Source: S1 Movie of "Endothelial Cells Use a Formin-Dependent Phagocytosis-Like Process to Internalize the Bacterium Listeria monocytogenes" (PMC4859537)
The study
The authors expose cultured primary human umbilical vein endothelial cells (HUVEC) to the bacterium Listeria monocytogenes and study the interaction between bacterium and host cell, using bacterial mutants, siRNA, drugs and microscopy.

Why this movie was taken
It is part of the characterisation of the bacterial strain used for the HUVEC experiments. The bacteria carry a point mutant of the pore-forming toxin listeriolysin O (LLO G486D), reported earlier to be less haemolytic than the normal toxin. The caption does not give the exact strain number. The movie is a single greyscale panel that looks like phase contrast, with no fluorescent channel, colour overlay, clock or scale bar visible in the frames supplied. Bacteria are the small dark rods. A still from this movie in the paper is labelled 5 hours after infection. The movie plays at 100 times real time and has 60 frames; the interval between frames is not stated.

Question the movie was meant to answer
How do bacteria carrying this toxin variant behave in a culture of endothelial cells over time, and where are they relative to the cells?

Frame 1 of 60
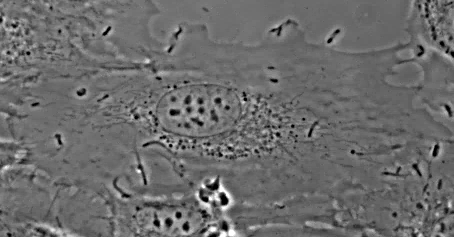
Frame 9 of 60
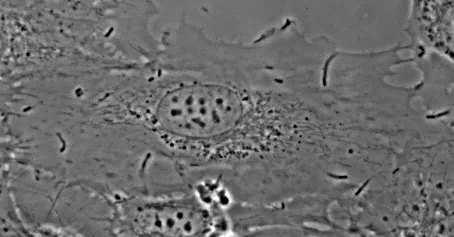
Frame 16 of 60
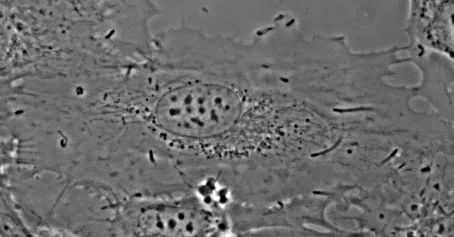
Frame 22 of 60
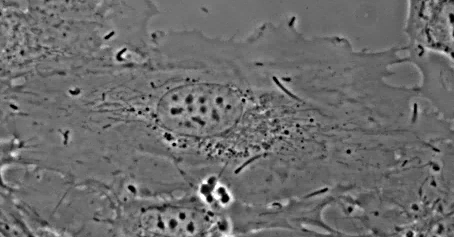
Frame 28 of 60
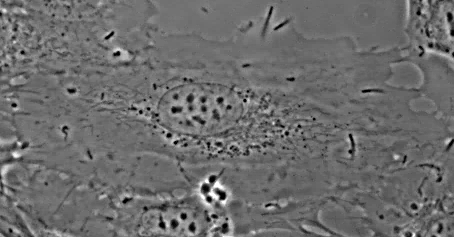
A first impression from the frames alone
A curled body keeps its stalk in one place for almost the whole movie, then straightens. A hooked, ring-like or Y-shaped dark body stays at nearly the same place from frame 1, repeatedly coiling and reopening, and becomes a long straight stalk only in about frames 56-60. Other tails in this cell fade within a few frames once their bacterium stops. The notes treat only its late Y shape and straightening. A stalk that persists without travel may be a dorsal membrane protrusion with a stabilised actin core, or a tethered bacterium whose assembly keeps bending its own tail.

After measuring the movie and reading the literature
Slow circling bacterium leaves slow-fading actin tail pieces
One labelled bacterium creeps in tight loops inside a thin part of the cell at about a tenth of the speed of its fastest neighbours, and the three dark tail pieces measured behind it faded over many frames while those behind fast bacteria were gone in about three.

Three tests that would settle the cause are missing: height or membrane imaging, an actin channel, and tail fading inside a known protrusion measured the same way. What follows is what the pictures do show.

In a thin part of the main endothelial cell, a dark hooked body stays within about 7 x 11 um for the whole movie. The first reader saw a stalk that coils, reopens and finally straightens. The body is real, but the description needs changing. S4 is the same recording, cropped and with bacterial fluorescence laid over it. It shows one bacterium at the advancing end: it goes down, makes a U-turn, climbs, circles and heads down again. The label has gaps, but the body is continuous. Hook, Y and ring are parts of its track. The first tail's old end is at background by frame 28, the bottom of the next by about frame 33, the bottom of the ring by about frame 50. The straight rod is a fresh tail.

So the reader's refutation tests are not met: no exchange of bacteria was seen, and the tail turns over more slowly than those of fast bacteria. Three of three measured pieces, all from one bacterium, had half-lives of about 12, 4.4 and 2.9 frames. Fast tails on the right fade in about three frames, and those in the lower left a little more slowly. The two measurements were not made identically, and both choices favour a difference. Tail length over speed was also long for some other slow tracks, so that measure does not make this body special. It moves at about 1.3-1.5 px/frame.

A dorsal protrusion is less likely but not excluded. The halo matches running bacteria and is weaker than in the S4 protrusion event, though that event's halo fell in two of six frames. The old tail end drifts with six of eight neighbouring patches, not all. A tether is unlikely, as no anchor lasts.

S2 has one nearly immobile bacterium with a hooked tail in all sampled frames, judged by eye. S3, wild type, could not be judged, so nothing can be tied to the toxin variant.

The paper reports motility and tails in general; Fig 1A marks other tails. The nearest opened review describes ezrin on tails in protrusions. I judge this a slow, looping example of ordinary actin-based motility. What is left as new is small: slow fading in one bacterium, cause untested. Photobleaching actin tails of slow and fast bacteria in one cell, with membrane in 3D, would decide.

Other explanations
1. Dorsal protrusion with a stabilised core (about 20%). For: slow fading, bending shape; ezrin marks Listeria tails in protrusions but not in the cell body (PMC3728924). Against: halo mostly as for running bacteria, planar self-crossing track, old ends fade to background while the bacterium moves on. Not excluded.
2. Tethered bacterium bending a fixed tail (about 7%). For: confinement, reshaping f9-17. Against: successive old ends fade and new tails start elsewhere.
3. Different bacteria replacing each other (<3%). Against: continuous body, one label at a time, though the label has gaps.
4. Drift, splice or compression artefact (<2%). Against: nucleus drift 3.4 px, even frame differences.

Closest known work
Nearest opened: PMC4859537 (source, passages read): same recording; tails and motility, not this body or tail fading.
PMC3728924 (passages read): review; ezrin on Listeria tails in protrusions but not in the cell body. Bears on rival 1.
PMC12421892 (passages read): protrusion dynamics; ERM proteins anchor the tail to the membrane. Differs: intercellular protrusions.
PMC3236215 (passages read): dynamin2 depletion lowers tail length and speed together. Differs: a perturbation; no looping or fading in the passages read.
PMC5893873 (search opening only): palladin depletion gives short, misshapen tails.
From memory, not opened: Theriot and colleagues 1992 (tail length proportional to speed, constant filament lifetime) and work on curved and circular Listeria tracks.
Left as new: only the fade of three tail pieces of one looping bacterium beside fast ones in the same cell.

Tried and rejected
The persistent-stalk reading was rejected: pieces fade one after another. Per-pixel dark-dwell maps were not the main measure, as drift and the bacterial body inflate them. Length/speed from automatic tracking gave negative values for immobile objects and inflated ones for slow tracks, so it is no longer used to single out this body. Flow tracking f27-60 jumped between textures. The knob at (64,128), f40-60, was not fitted because the head passes close by. S3 projections were uninformative. Eight literature searches found no report of this behaviour, but the search covers titles and abstracts only.

